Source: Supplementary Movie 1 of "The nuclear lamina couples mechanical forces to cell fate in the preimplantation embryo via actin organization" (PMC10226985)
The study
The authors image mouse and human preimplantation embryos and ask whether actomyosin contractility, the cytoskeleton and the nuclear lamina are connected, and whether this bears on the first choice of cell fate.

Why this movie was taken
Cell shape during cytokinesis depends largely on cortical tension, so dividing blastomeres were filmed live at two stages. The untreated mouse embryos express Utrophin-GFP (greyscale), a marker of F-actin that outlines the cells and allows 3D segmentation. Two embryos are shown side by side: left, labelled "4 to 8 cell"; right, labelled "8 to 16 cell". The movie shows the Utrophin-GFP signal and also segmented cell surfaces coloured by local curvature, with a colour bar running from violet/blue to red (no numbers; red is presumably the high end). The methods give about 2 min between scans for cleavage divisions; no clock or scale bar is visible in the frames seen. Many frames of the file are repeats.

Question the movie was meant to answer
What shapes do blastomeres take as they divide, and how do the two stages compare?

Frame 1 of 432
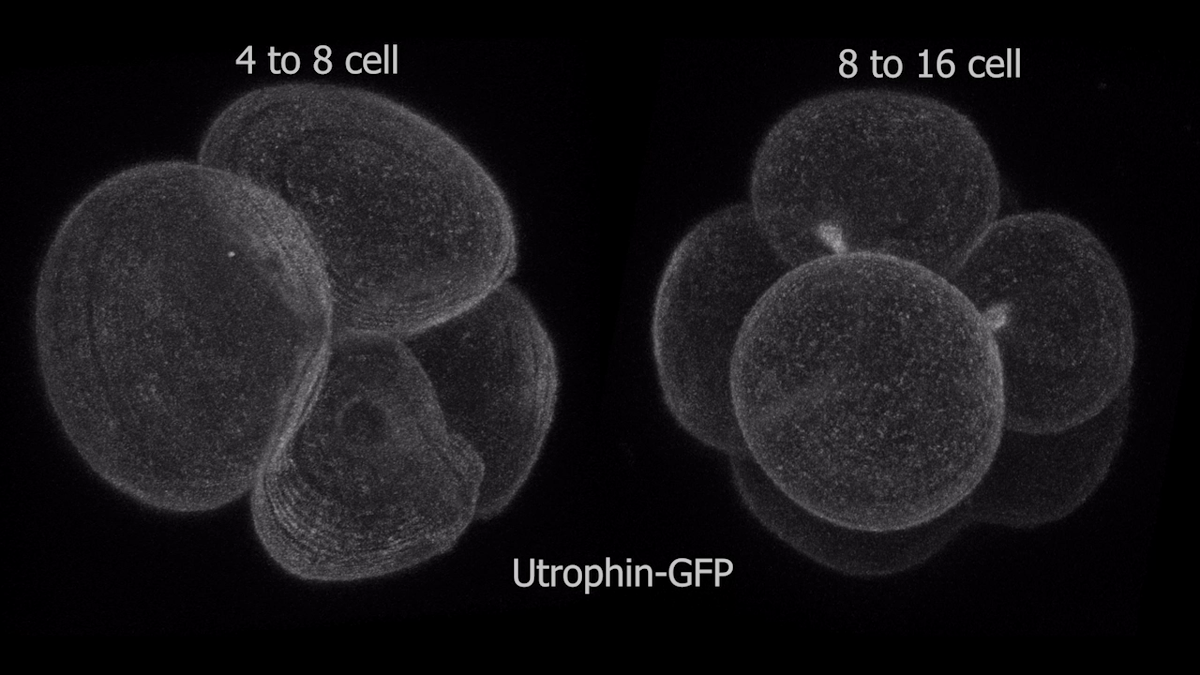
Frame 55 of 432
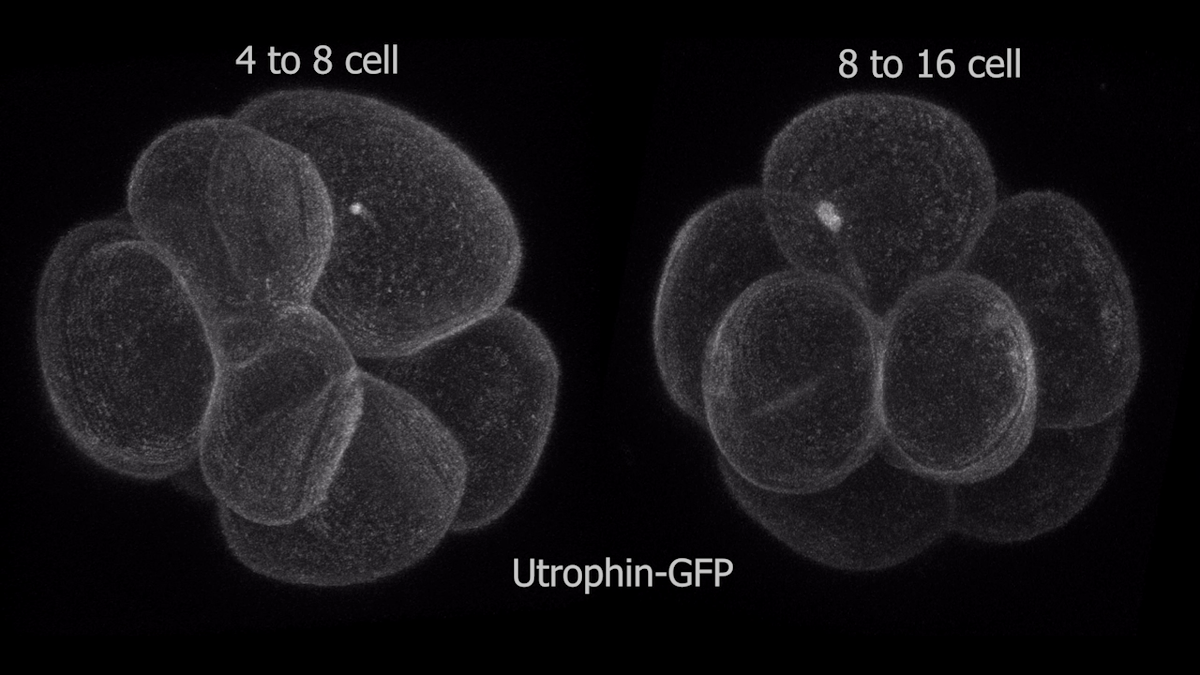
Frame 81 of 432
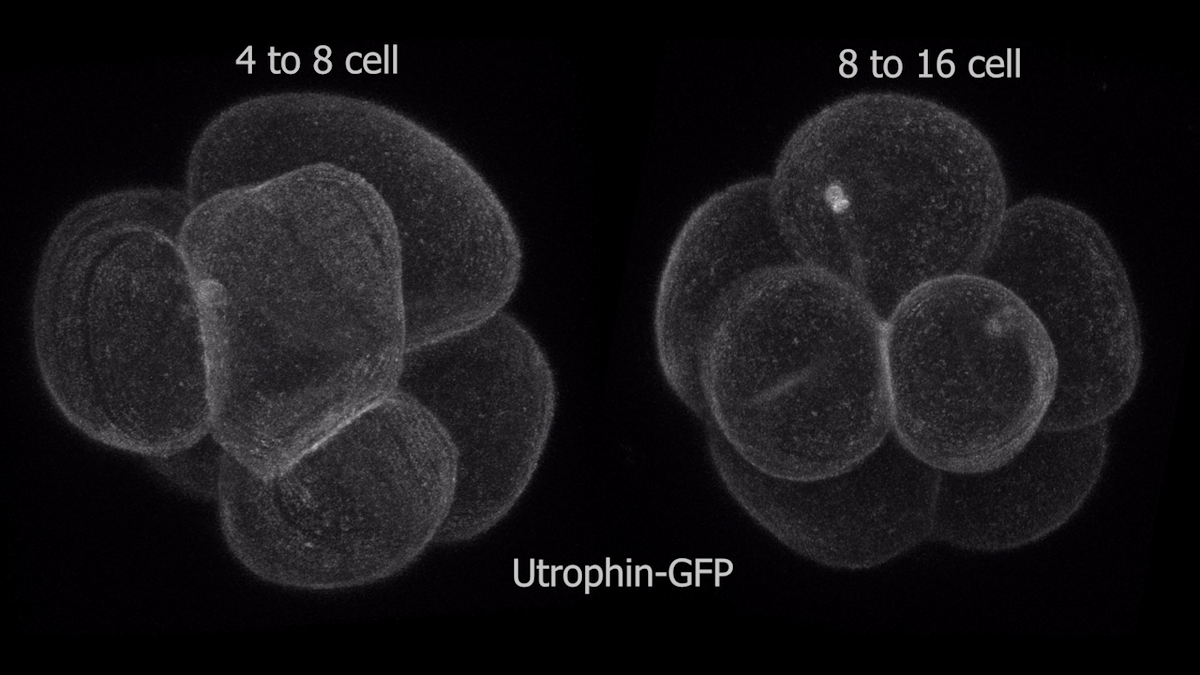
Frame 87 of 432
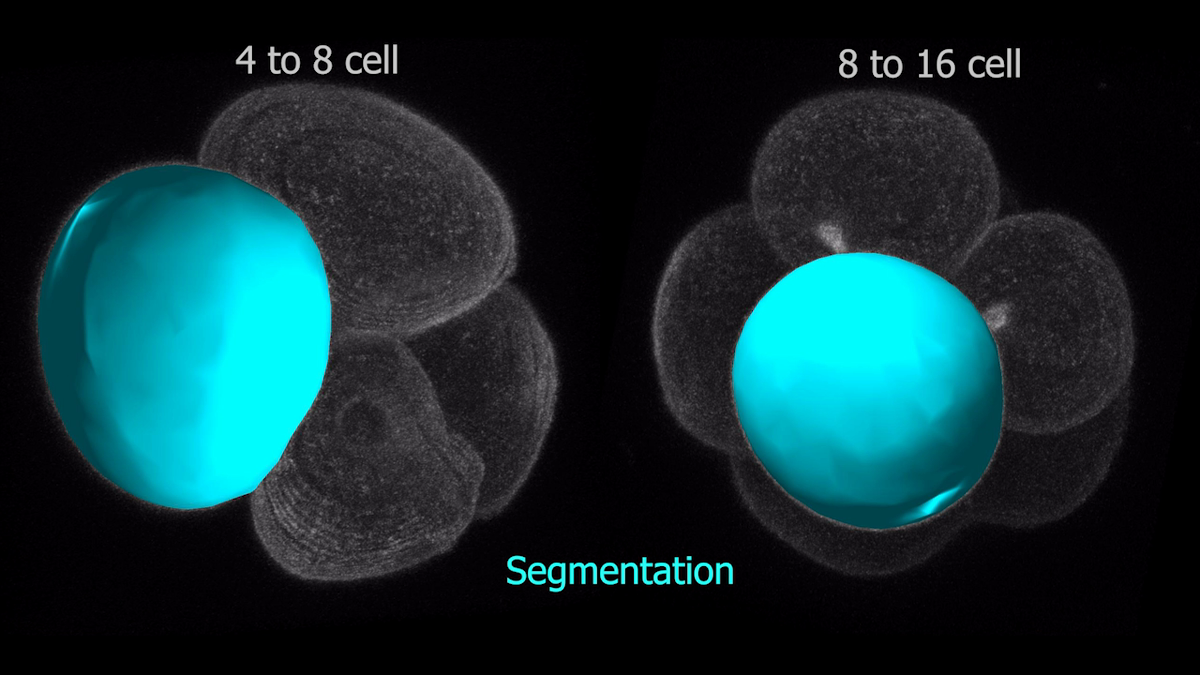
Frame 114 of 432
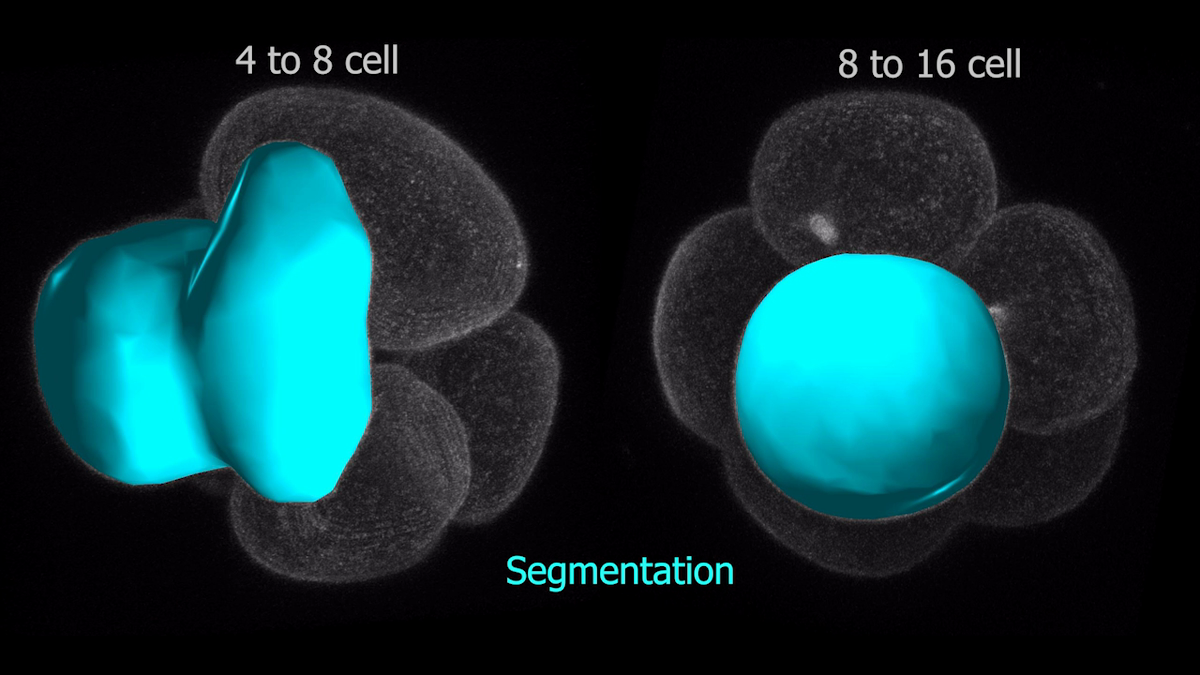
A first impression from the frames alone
Division orientation differs between the two examples and could account for part of the stage difference. Seen: in the 4-to-8 embryo one half faces outward and stays oval, while the other faces the neighbours and is the half that stretches and pinches. In the 8-to-16 embryo the sisters lie side by side on the near face, both apparently well exposed. Inference: the irregular shape could come from a division axis aimed at neighbours that block elongation, rather than from a cortex typical of the 4-cell stage. The regular 8-cell division was not tested in that geometry.

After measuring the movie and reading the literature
Division direction differs between two example embryos
In the two mouse embryos filmed (one division each), the distorted early division points towards its neighbours as seen in projection and the smooth later one runs along the surface, but whether direction or neighbours cause the distortion cannot be tested here, and two measurements speak against neighbours simply blocking the cell.

What cannot be tested comes first. The movie has one division per stage, shown as projections, and there is no second movie. Matched-angle comparison, 3D contact area and isolated blastomeres are all missing, so the causal half of the finding stays open.

The descriptive half holds, 1 of 1 at each stage. In the 4-to-8 embryo the sisters lie on a line 14-20 degrees from the direction of the embryo centre. In the 8-to-16 embryo they lie side by side on the near face, 58-61 degrees in projection and about 78 degrees after a rough depth estimate. The 4-cell figure is only a projection. The inner half overlies its sister and neighbours, so the true angle may be much larger.

The distortion sits in the neighbour-side half: aspect ratio 2.5, solidity 0.85, against 1.5-1.6 and 0.96-0.98 for the outward half and near-round 8-cell sisters.

Two measurements speak against simple blocking. The cell lengthens by 1.26 times, close to the 1.32 of the 8-cell division, and grows toward the neighbours while its outer edge stays put. The half then recovers to solidity 0.97 within about 10 minutes while the projected axis hardly changes. Two results soften this. The right neighbour's surface shifts by up to 20 pixels and the lower neighbour could not be tracked, so relief of an obstacle is possible. The 8-cell embryo's upper neighbour shifts more, up to 32 pixels.

I also tested whether the waist was an active constriction. A fixed box suggested a brief actin-marker rise, but a control following the moving edge found no enrichment from t7, while a box on the ordinary 8-cell furrow rose from 0.94 to 1.40. I drop that idea. A half adhering to two neighbours and hanging over the gap remains possible.

The paper's plot covers 11 and 8 divisions, P = 0.006, with no angles in the passages read or in the review file. Published 8-to-16 spindle angles put about 35% within 40 degrees of the radius (PMC2781390). If the eight were unselected, at least one was probably radial, yet none fell below about 0.90. This is borrowed inference.

The stage explanation is not proved either: measured tension falls from zygote to early 8-cell (PMC8982894).

Verdict: a real contrast between two chosen examples and a fair uncontrolled variable; cause undecided, with blocking the less likely main one. Scoring angle and contact area in the 19 existing segmentations would be the next step.

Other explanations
(1) The reader's idea: axis aimed at blocking neighbours accounts for part of the stage difference (about 25%). For: orientation differs in the two examples; the distorted half faces the neighbours; the 8-cell embryo's upper neighbour shifts more (up to 32 px), which would fit a less confined setting. Against: x1.26 inward growth; recovery with unchanged axis. Borrowed statistic: about 35% of 8-to-16 spindles lie within 40 degrees of the radius (PMC2781390); if the paper's 8 divisions were unselected and independent, the chance that none was radial is about 0.65^8 = 3%, yet 0 of 8 fall below about 0.90. The paper's angles are unknown, so this is inference. Orientation could still explain the two lowest 8-cell points.
(2) Adhesion bridge: the half sticks to two neighbours and hangs over the gap (about 15%). For: the waist lies over the dark gap, lobes over each neighbour, and the waist has no extra actin marker. Depth of contact unknown.
(3) Active extra constriction (about 5%): suggested by a fixed-box rise, not upheld by the moving-edge control.
(4) Zona fixing the outer end: contributory at most; zona not visible.
(5) Segmentation or projection artefact (below 5%): the raw images show the same outlines.

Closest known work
Nearest: PMC2781390 (passages opened), 3D spindle angle to the embryo radius at 8-to-16, linked to how far the cell bulges. Same angle, same link of geometry and mitotic shape; differs in having no 4-cell stage and no cytokinetic irregularity. What is left as new: only the remark that in this paper's two examples stage and division direction vary together.
PMC6892278 (passages opened): shape and polarity set division direction, the reverse question.
PMC8982894 (passages opened): measured tension falls from zygote to early 8-cell; no division shape. Conflicts with a simple low-tension reading of 4-cell irregularity.
PMC8713988 (passages opened): transient rounder-distorted-rounder shapes and use of free space in the zygote.
PMC11194556 (passages opened): confinement turns the division axis in zygotes.
PMC5376319 (passages opened): isolated 8-cell blastomeres; no shape measure found.

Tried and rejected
Active constriction at the waist: rejected as a claim; the fixed-box rise came partly from the bright edge leaving the box, and the moving-edge control shows no enrichment from t7. 'Neighbours still': narrowed; outlines move little but right-neighbour texture moves up to 20 px and the lower neighbour was not trackable. Whole-embryo drift: not the cause, embryo extents steady. Repeated frames: 13 real time points. Blocked elongation: not seen. 3D angle: not recoverable. Eight searches found no test of cytokinetic shape against division angle at these stages.

